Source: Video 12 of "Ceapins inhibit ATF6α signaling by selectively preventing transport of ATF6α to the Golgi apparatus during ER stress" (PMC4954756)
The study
The authors use live and fixed imaging of cultured human U2-OS (osteosarcoma) cells to ask how Ceapins, inhibitors of ATF6α signalling, act on ATF6α, a membrane-bound transcription factor of the unfolded protein response.

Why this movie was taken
It is the no-Ceapin control for compound addition and washout with protein synthesis blocked. Cells stably express GFP-ATF6α (greyscale, the only channel), which reports where ATF6α and any GFP-carrying fragment of it are. They were pretreated for 3 h with cycloheximide (0.1 µg/ml), which was kept in all solutions. DMSO vehicle was added just after 0 min; about 16 min later the medium was removed, the cells were washed once with PBS and fresh medium without compound was added. No ER stressor was used. Spinning disk confocal, 20x air objective, 37 °C, one frame per minute; the printed clock runs from -3 to 31 min. Single panel; no scale bar.

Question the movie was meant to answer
With protein synthesis blocked, does the distribution of GFP-ATF6α change, or stay the same, when vehicle is added and then washed out?

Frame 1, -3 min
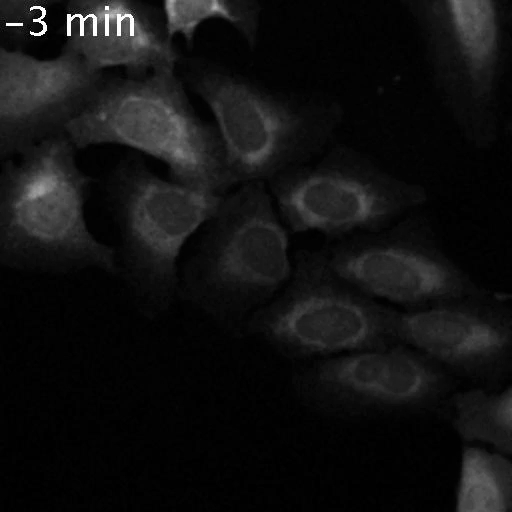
GFP-ATF6α sits in the endoplasmic reticulum (ER) of these U2-OS cells as a stress sensor waiting for use. From other work, ATF6α spans the ER membrane with a stress-sensing domain in the lumen and a transcription factor domain in the cytosol. Under stress it travels in COPII vesicles to the Golgi, where the proteases S1P and S2P cut it, and the freed cytosolic fragment, which should carry the GFP, enters the nucleus. Three hours of cycloheximide should have stopped most new synthesis, so any change would mainly reflect movement, cleavage or loss of existing molecules. The control asks whether vehicle, washing and medium exchange cause such change by themselves.

Before vehicle, most cells look unstressed: the reporter outlines the nuclear envelope, which is continuous with the ER, and fills the perinuclear ER, fading outward, while nuclei are dimmer. The cells are not uniform. In the close-up, two brighter cells have nuclear signal close to that of their surroundings, perhaps from some basal cleavage or out-of-focus light from thicker cells. One has a compact bright patch beside its nucleus, possibly Golgi or dense ER; without a Golgi marker I cannot tell. Apart from an occasional small spot, I see no widespread clustering into foci.

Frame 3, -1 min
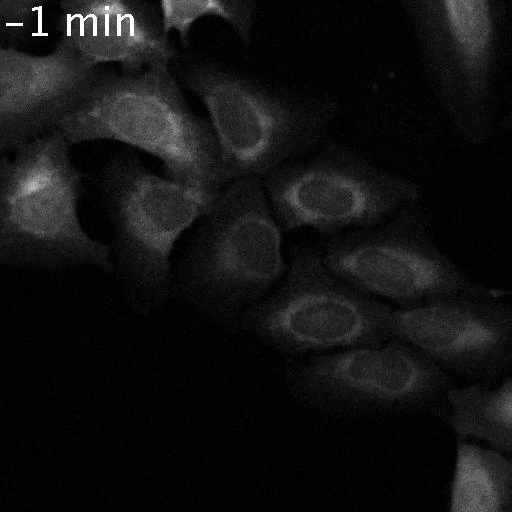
GFP-ATF6α stays in the ER over these two minutes before vehicle, with no sign that cells are sending it onward or cleaving more of it. The reporter still outlines the nuclear envelope and fills the perinuclear ER, most nuclei remain dimmer than the surrounding ER, and no new foci gather. This gives a steady, though short, baseline. Individual molecules are probably still diffusing within the ER membrane, but that movement would not show when their overall distribution is constant.

The differences between cells persist too. The two brighter cells keep their relatively high nuclear signal, and the compact patch beside one nucleus holds its place, which fits a lasting organelle region better than a passing transport carrier, but does not separate Golgi from dense ER. The small spot in the other bright cell becomes less distinct, which slight defocus or noise could explain. All cells shift together, so this is stage drift rather than migration.

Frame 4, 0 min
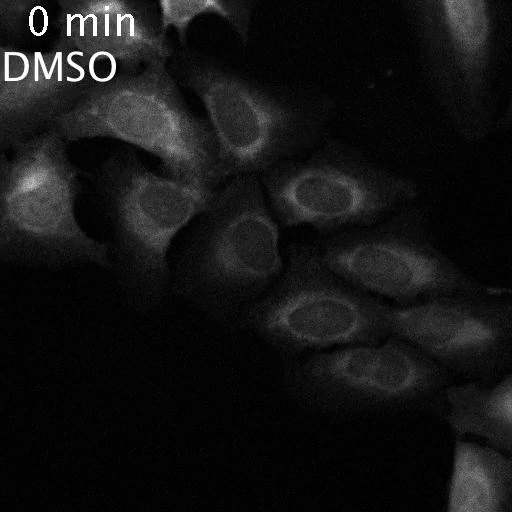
GFP-ATF6α stays in the ER as the vehicle step begins, with no sign of mobilization. The reporter still outlines the nuclear envelope and fills the perinuclear ER, most nuclei remain dimmer than the ER around them, and no new foci gather. Although the frame carries the DMSO label, vehicle went in just after 0 min, so this is best read as the last baseline point rather than a response.

The cells brighten by a few percent, in nuclei and ER alike, and the cell-free background rises too. ATF6α entering the nucleus or leaving the ER would change one compartment against the other, so a shift in illumination or focus explains this better. Nuclear envelopes stay about as distinct as at -1 min. The small spot beside one bright cell's nucleus persists without a clear change. The neighbour's compact patch stays about twice as bright as its nucleus, so it is probably a stable membrane region, still not identifiable as Golgi or dense ER.

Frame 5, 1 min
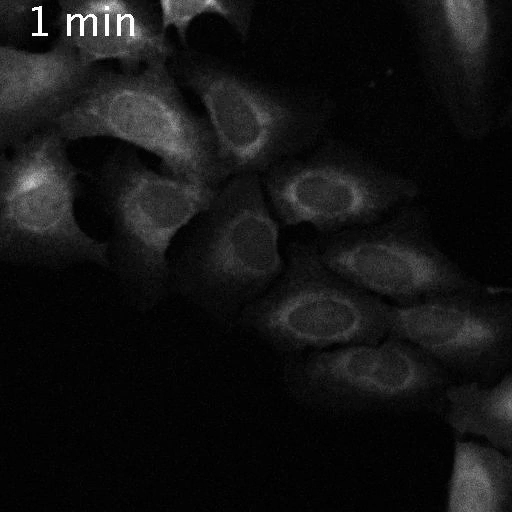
GFP-ATF6α stays spread through the ER in the first frame after vehicle, so neither the DMSO nor the disturbance of adding it causes an immediate redistribution. The reporter still outlines nuclear envelopes and fills perinuclear ER, most nuclei remain dimmer, and no foci appear. This argues against near-instant clustering of the existing ATF6α, but one minute is too short to rule out export and cleavage: in other work, even strong ER stress usually needs many minutes to bring ATF6α to the Golgi and its fragment into the nucleus.

The two brighter cells keep their high nuclear signal, and the compact patch beside one nucleus stays in place, slightly softer. A cell farther along the group, with ER signal concentrated at one end, now shows a clearer, darker nucleus. A small focus change probably explains these differences better than ATF6α leaving one compartment for another, since some structures sharpen while others soften.

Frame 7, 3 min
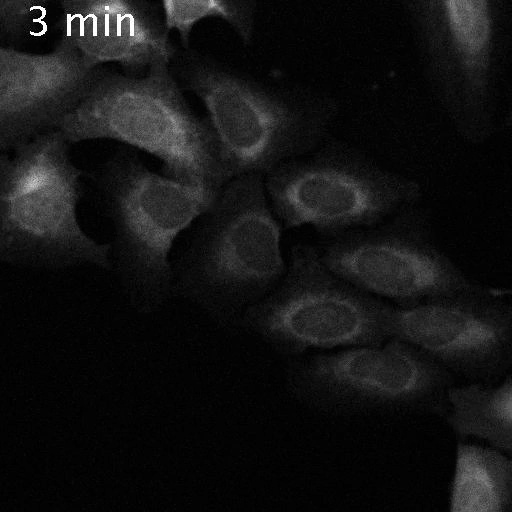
GFP-ATF6α keeps its ER distribution through the third minute after vehicle, so DMSO has still not set off clustering or visible movement toward the nucleus. The reporter still fills the perinuclear ER and outlines the nuclear envelope, and most nuclei remain dimmer than the ER around them. With synthesis blocked, this steadiness suggests that the existing pool is largely retained, though a small flow to the Golgi balanced by return or loss would look the same.

The compact patch and the small spot keep their places beside the nuclei of the two brighter cells, so neither looks like the start of a vehicle response. The patch-bearing cell's nuclear rim softens, and in the lowest cell of the group a line across the nucleus, probably an envelope fold or the border between two lobes, becomes fainter. Slight defocus explains both better than ATF6α leaving the envelope, since neighbouring rims stay distinct.

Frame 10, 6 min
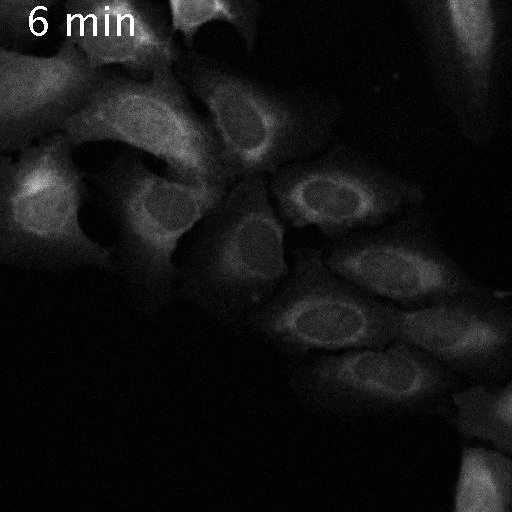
GFP-ATF6α remains spread through the ER six minutes after vehicle, so DMSO still triggers neither clustering nor a visible shift into nuclei. The reporter keeps outlining nuclear envelopes and filling the perinuclear ER, and most nuclei stay dimmer than the ER around them. With replacement synthesis blocked, the lack of any obvious fading suggests that the existing pool is not being rapidly degraded or cleaved, although slow turnover would not show over this interval.

In the two brighter cells, the small spot and the compact patch persist beside the nuclei, again behaving like lasting membrane regions. A faint spot becomes visible near the lower edge of a dimmer cell in the middle of the group; one isolated spot could be a vesicle, debris or something entering focus, and does not amount to clustering. The cell with ER concentrated at one end loses its clear nuclear outline, which supports the earlier reading that its darker nucleus reflected focus rather than ATF6α leaving it.

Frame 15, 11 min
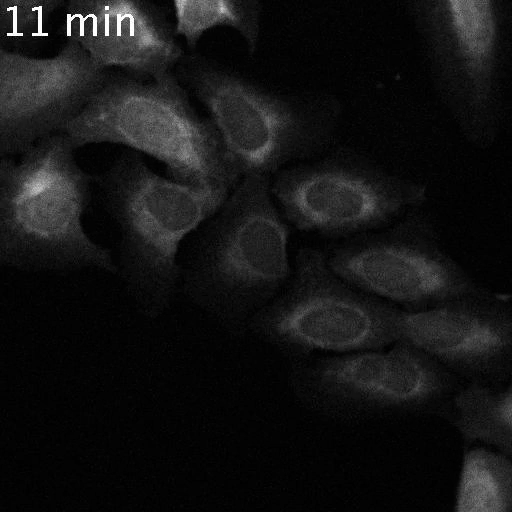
GFP-ATF6α keeps its ER distribution eleven minutes after vehicle, with no visible progression toward clustering or nuclear entry. Nuclear envelopes and perinuclear ER remain outlined, and most nuclei stay dimmer than their surroundings. This is a strong negative for clustering, because in the matching Ceapin-A1 movie, also with cycloheximide, foci appear within one to two minutes and are widespread by this time. It is weaker for export and cleavage: in the study's ER-stressor movie, the reporter gathers beside nuclei only from about 15 min. With synthesis inhibited, the persistent ER pool is probably mostly older molecules.

The compact patch stays beside its nucleus, and the small spot in the other bright cell persists, sometimes looking like two close spots, with no others gathering around it. The line across the lowest cell's nucleus is clear again, supporting a lasting fold or lobe border that moves in and out of focus. The isolated spot noted under the middle cell at 6 min was probably floating debris rather than a vesicle, because a similar spot then drifts away across cell-free space.

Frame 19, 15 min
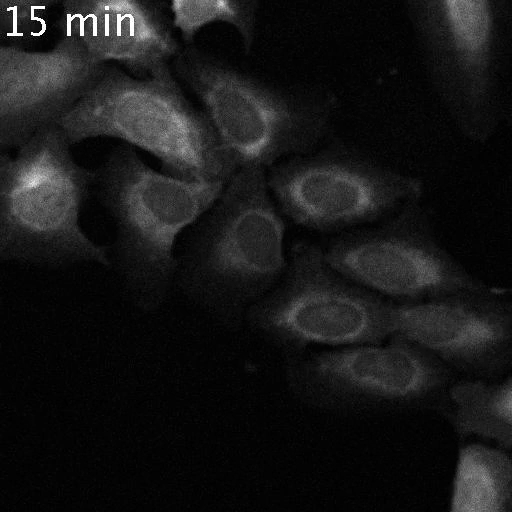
GFP-ATF6α stays in the ER through fifteen minutes of vehicle, with no sign that DMSO has made cells cluster it or send its fragment into the nucleus. The reporter still outlines nuclear envelopes and fills perinuclear ER, and most nuclei remain dimmer. With synthesis inhibited, vehicle exposure leaves the existing pool in place. The result is firm for clustering, which Ceapin-A1 causes within minutes in the matching movie. It is less firm for cleavage: in the study's ER-stressor movie, nuclei fill only after about 40 min.

Cells and background all look roughly a fifth brighter at 15 min, and the field jumps as if the dish had been touched. A change in illumination or focus explains this better than cleavage, because nuclear signal does not rise relative to the ER. The compact patch stays beside its nucleus. The small spot in the other bright cell alternates between looking single and double without recruiting others, so it probably marks one or two small membrane structures near the resolution limit rather than growing foci.

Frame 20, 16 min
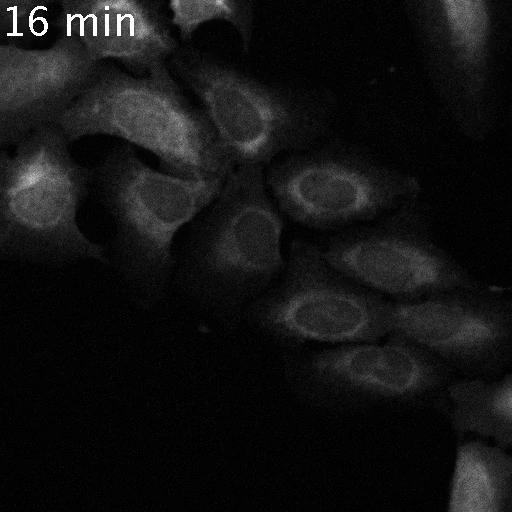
GFP-ATF6α keeps its ER distribution at sixteen minutes, with neither clustering nor a gain of nuclear signal relative to the ER. The reporter still fills the perinuclear ER and outlines nuclear envelopes, and most nuclei remain dimmer. Medium removal was due at about this time, but the faint haze in cell-free areas is the same as through the vehicle phase, so the cells are probably still in vehicle medium. This is then the best end point for vehicle exposure.

The cells dim together, in nucleus and ER alike, back to their level before the 15 min brightening. This fits a passing change in illumination or focus; a one-minute loss of ATF6α from both compartments in nearly every cell is less likely, even with synthesis inhibited. The compact patch keeps its place, the small spot recruits no others, and the line across the lowest cell's nucleus stands out again, consistent with a lasting fold or lobe border.

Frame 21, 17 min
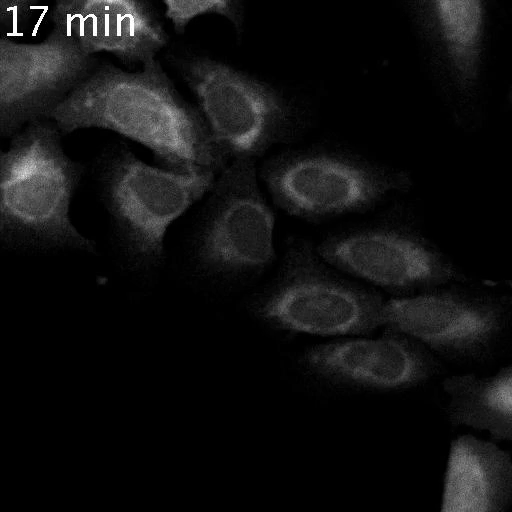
GFP-ATF6α stays in the ER as the medium comes off, so this handling step does not make the cells cluster it or send it visibly toward the nucleus. The PBS label has not yet appeared and the haze between cells has vanished, so the dish is probably drained. The study's vehicle and Ceapin washout movies darken in the same way one frame before their PBS labels. The cells keep their outlines and contacts while the whole field jumps, so handling moved the dish without detaching or rounding them.

Nuclei look darker against the ER, and envelopes stand out more crisply in many cells. Loss of cleaved fragment from nuclei is unlikely, because cell-free areas and dim cell margins darken too. Removing the liquid probably removed a diffuse haze, so some apparent nuclear signal earlier may not have been ATF6α.

The compact patch broadens along its nucleus, covering roughly a fifth more area than late in the vehicle phase, and the nuclear edge beneath it sharpens. A shifted focal plane exposing more thick membrane explains this better than ATF6α gathering, because the patch does not brighten relative to the nucleus. The small spot is sharper, with fainter specks nearby, matching the general gain in contrast rather than new foci.

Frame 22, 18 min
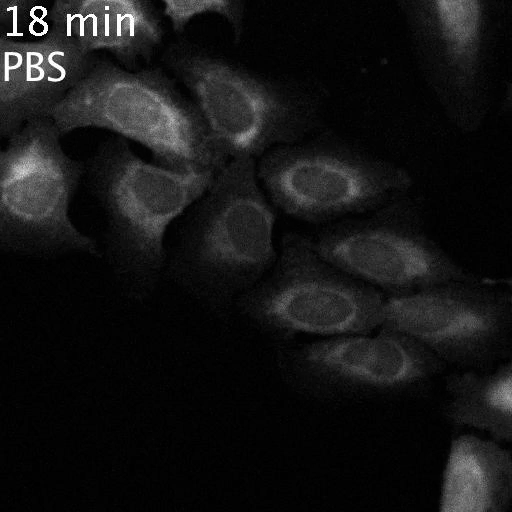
GFP-ATF6α stays in the ER as the cells sit in PBS, so losing medium nutrients and serum for this brief step does not make them cluster it or move it visibly toward the nucleus. Nuclear envelopes and perinuclear ER remain outlined, and most nuclei stay dimmer. The cells also keep their shapes and contacts.

The thin outer cytoplasm of many cells becomes visible again, nuclei regain signal, and the haze between cells returns. ATF6α spreading outward or entering nuclei within a minute is unlikely, because cell-free areas brighten as well; refilling the dish explains all three. Cells are also somewhat brighter overall than late in the vehicle phase, as happens at the PBS step in the study's vehicle and Ceapin washout movies, so this is a handling effect rather than ATF6α gain.

The broadened patch beside one nucleus keeps its brightness. The small spot in the bright cell looks single, and its fainter neighbours fade, so no foci are growing.

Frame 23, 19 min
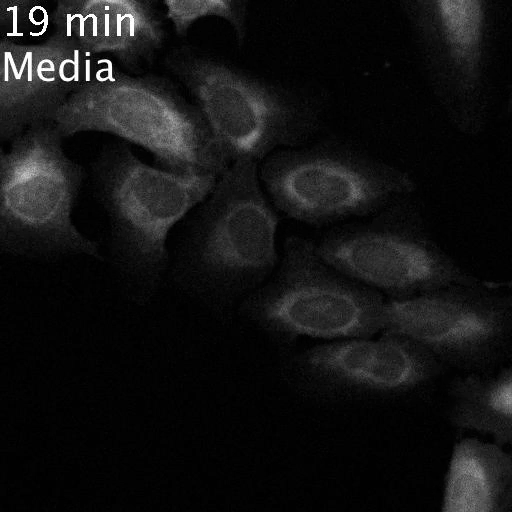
GFP-ATF6α stays in the ER as fresh medium returns, so finishing the wash causes neither immediate clustering nor a visible shift into nuclei. The reporter still fills the perinuclear ER and outlines nuclear envelopes, and most nuclei remain dimmer. Cells keep their shapes and contacts. Because vehicle never moved the pool, there is no relocated ATF6α to recover here; this phase tests only whether the solution change itself disturbs it.

Many cells dim by several percent, in nucleus and ER alike, and the cell-free background falls with them. A shared change of this kind fits the new solution, illumination or focus better than sudden loss of the pool, which would not darken cell-free areas. The elongated bright cell's nuclear rim softens while the broad patch in its neighbour persists. The small spot has a faint companion again, as it did at 17 min, so this is probably the same flicker in visibility rather than new foci.

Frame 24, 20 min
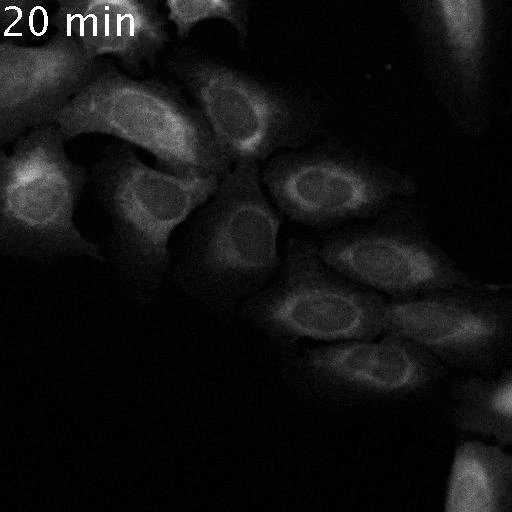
GFP-ATF6α stays in the ER through the first minute back in fresh medium, so restoring nutrients and serum neither clusters it nor sends it visibly toward the nucleus. The reporter still fills the perinuclear ER and outlines nuclear envelopes, most nuclei remain dimmer, and cells keep their shapes and contacts. One minute is too short to exclude a delayed response to the wash, since export to the Golgi and cleavage would take longer to show.

The elongated bright cell's nuclear rim, softened at 19 min, is clear again, and some neighbouring rims sharpen too. This supports a temporary focus change over ATF6α leaving and re-entering the envelope. The line across the lowest cell's nucleus fades while its outline stays visible, also consistent with a fold or lobe border at a slightly different height. The compact patch persists. The small spot now looks like a short streak without its companion, perhaps a small tubule or two unresolved structures, but it recruits no others.

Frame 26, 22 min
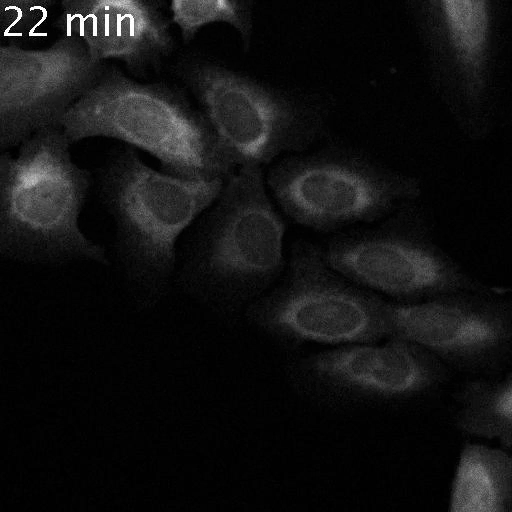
GFP-ATF6α stays in the ER through the third minute back in fresh medium, so neither the wash nor the restored nutrients and serum have set off clustering or visible nuclear entry. The reporter still fills the perinuclear ER and outlines nuclear envelopes, and most nuclei remain dimmer. Cells keep their shapes and contacts while the whole field drifts together. With synthesis blocked, this still looks like the same pool being retained, though a delayed response or slow turnover cannot yet be excluded.

The small spot in the elongated bright cell rounds up, then looks slightly elongated again without recruiting others, so its earlier streak need not mean a tubule; one or two structures near the resolution limit fit as well. The compact patch persists. In the lowest cell, the line across the nucleus becomes a blurred, irregular band, while the nucleus of the cell with one-sided ER becomes easier to pick out. Slightly different focal heights probably explain both better than ATF6α moving between compartments.

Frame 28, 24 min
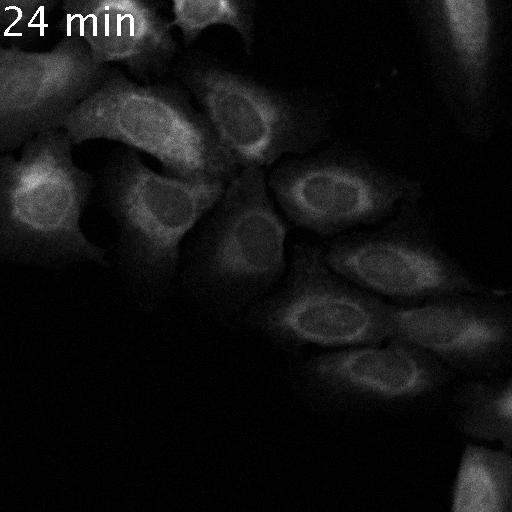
GFP-ATF6α stays in the ER about five minutes after fresh medium returned, so the wash has still not led cells to cluster it or send it visibly into nuclei. The reporter keeps outlining nuclear envelopes and filling the perinuclear ER, and most nuclei remain dimmer, with no obvious loss of the existing pool while synthesis is blocked. This extends the washout comparison, but slow export, cleavage or turnover could still go unseen.

In the lowest cell, the blurred band across the nucleus fades, leaving a more evenly dim interior with an indented upper edge. An envelope fold or lobe border leaving focus fits this better than ATF6α draining from the nucleus within two minutes, since its rim stays visible. The compact patch persists beside its nucleus, and the small spot in the elongated bright cell blurs and then becomes rounder without recruiting others, continuing its earlier flicker.

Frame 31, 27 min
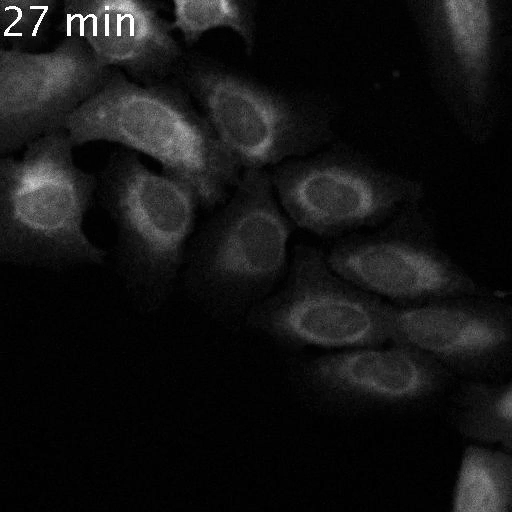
One cell beneath the elongated bright cell changes shape abruptly, while GFP-ATF6α stays in the ER throughout the group. Between 26 and 27 min, this cell loses the ER-filled arm that reached toward its neighbours. Its nucleus moves away from the lost arm by nearly a fifth of its width, and its angular outline becomes a smoother, longer oval. An adhesion or cell contact probably let go, allowing actomyosin tension to pull the arm in and relieve stress on the nucleus; in other work, partial loss of adhesion triggers actomyosin-driven retraction (PMC10165398). A faint ragged strip remains beside the bright neighbour, either residue from the detached arm or the neighbour's own thin edge. The ER on the side away from the lost arm brightens slightly more than other cells do in this brighter frame, as expected if retraction crowds and thickens it, so this is not ATF6α clustering. Focus alone would not explain such a change in one cell while its neighbours hold their shapes, and a single cell cannot link it to the wash.

Elsewhere, nuclei gain little or no signal relative to the ER, the patch persists, and the small spot recruits no others.

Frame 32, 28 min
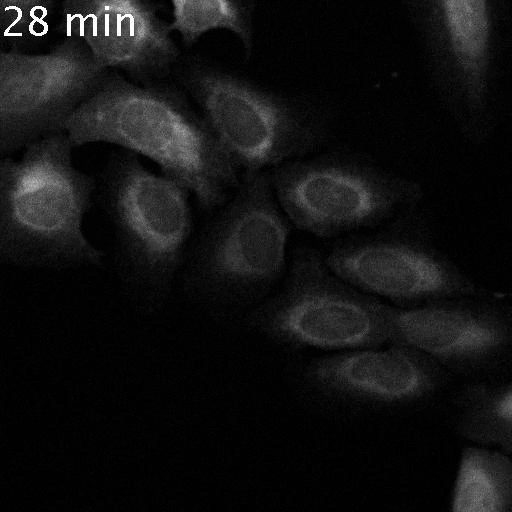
The retracted cell beneath the elongated bright cell settles rather than collapsing, and GFP-ATF6α stays in the ER throughout the group. After the abrupt change between 26 and 27 min, its nucleus shifts only about a third as far again away from the lost arm, and a dark gap now separates it more clearly from the ragged strip. A fast recoil followed by slow adjustment fits release of tension, with cytoskeletal and nuclear resistance probably damping what remains. Its nucleus stays smooth and dim. The ER on the far side continues to brighten relative to other cells, probably because retracting cytoplasm crowds it into a thicker layer, so the change of shape has not visibly triggered cleavage or clustering. The strip persists beside the bright neighbour, still either residue or that cell's edge.

Most cells dim while the bright neighbour's nuclear rim sharpens, more likely an illumination or focus shift than loss of ATF6α, since nuclei and ER dim together. The patch persists, and the fading small spot recruits no others.

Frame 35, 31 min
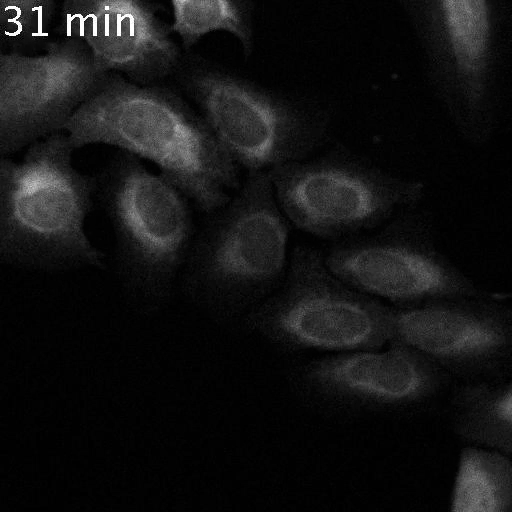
GFP-ATF6α ends the recording where it began, in the ER. About twelve minutes after fresh medium returned, the reporter still outlines nuclear envelopes, no field of foci has formed, and nearly all nuclei gain little or no signal relative to the ER. With synthesis inhibited, vehicle, washing and medium exchange therefore cause no common redistribution of the existing pool. Clustering in a matched Ceapin movie would be hard to blame on handling, though slow or balanced cleavage could escape detection.

One cell with a strong perinuclear ring is an exception: its nucleus has risen gradually from about 0.6 to 0.7 of the surrounding ER signal since before vehicle. Its envelope blurs as this happens, so out-of-focus ER over the nucleus is more likely than cleavage, which cannot be excluded. The elongated bright cell changes the opposite way, as ER beside its nucleus brightens and its nucleus does not, probably from thick membrane entering focus, although Golgi cannot be excluded.

The retracted cell does not rebuild its arm. Its smooth nucleus edges a little farther from the lost contact, and the ER behind it is now about a fifth brighter relative to other cells than before recoil, fitting continued crowding. The ragged strip looks continuous with the bright neighbour's tip, so it is more likely that cell's own thin edge than residue.

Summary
GFP-ATF6α is a stress sensor held in the ER membrane. In other work, ER stress sends it to the Golgi, where S1P and S2P free a cytosolic fragment that enters the nucleus (PMC6588346). Here, with no stressor and with cycloheximide limiting replacement, the existing pool stays in the ER. From -3 to 0 min it outlines nuclear envelopes and fills perinuclear ER, while most nuclei are dimmer. Vehicle, added just after 0 min, changes neither pattern through 16 min. At 17 min the drained dish loses its background haze, so nuclei look darker against the ER; at 18 min PBS restores it. Both effects recur in the study's other washout movies, so they reflect handling. After fresh medium returns at 19 min, the ER pattern persists to 31 min without widespread foci or general nuclear gain.

The clearest cellular event is separate: between 26 and 27 min, one cell abruptly loses an ER-filled arm and its angular nucleus becomes a smoother, longer oval, probably as tension is released. Its ATF6α remains in the ER, which brightens behind the nucleus as the cytoplasm crowds.

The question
GFP-ATF6α's overall distribution stays the same when vehicle is added and washed out. The -3 to 0 min frames give the baseline, 1 to 16 min cover vehicle, 17 to 19 min the handling, and 20 to 31 min the recovery; all show ER and nuclear-envelope signal without spreading foci. In the matching Ceapin-A1 movie, also with cycloheximide, foci appear within one to two minutes and largely disappear within about six minutes of washout, so the vehicle result is a clear contrast.

The movie answers clearly for clustering in this field. It answers less well for export and cleavage: in the study's ER-stressor movie, the reporter gathers beside nuclei only from about 15 min and fills them after about 40 min. Slow or balanced trafficking, basal cleavage and small foci could also escape a 20x objective with shifting focus, and the movie does not itself show how complete the synthesis block is.

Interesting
1. One cell's arm retracts between 26 and 27 min; its nucleus moves by nearly a fifth of its width and lengthens, and the arm is not rebuilt by 31 min. This could mean that a tensed contact had been deforming the nucleus. The shape change is certain, the cause moderately likely, and any link to washing unknown. Label actin, adhesions and lamin, cut single contacts by laser, and compare washed with unwashed dishes.

2. Nuclear and ER signals drift in opposite ways in two cells. The elongated bright cell's nucleus falls from about 0.95 to 0.8 of its ER signal as that ER brightens, while one cell with a strong perinuclear ring rises from about 0.6 to 0.7 as its envelope blurs. Focus and cell thickness probably explain both; confidence in cleavage is low. Take confocal stacks with a nuclear dye, then test S1P inhibition or a cleavage-resistant reporter.

3. One cell keeps a bright patch beside its nucleus from -3 to 31 min, and the patch broadens by roughly a fifth at medium removal without brightening relative to the nucleus. ATF6α could be residing in or cycling through the Golgi, or the ER there could be dense, with more of it entering focus after handling. Its persistence is clear, its identity is not. Co-image Golgi and general ER markers in stacks, and photobleach the patch to measure exchange.

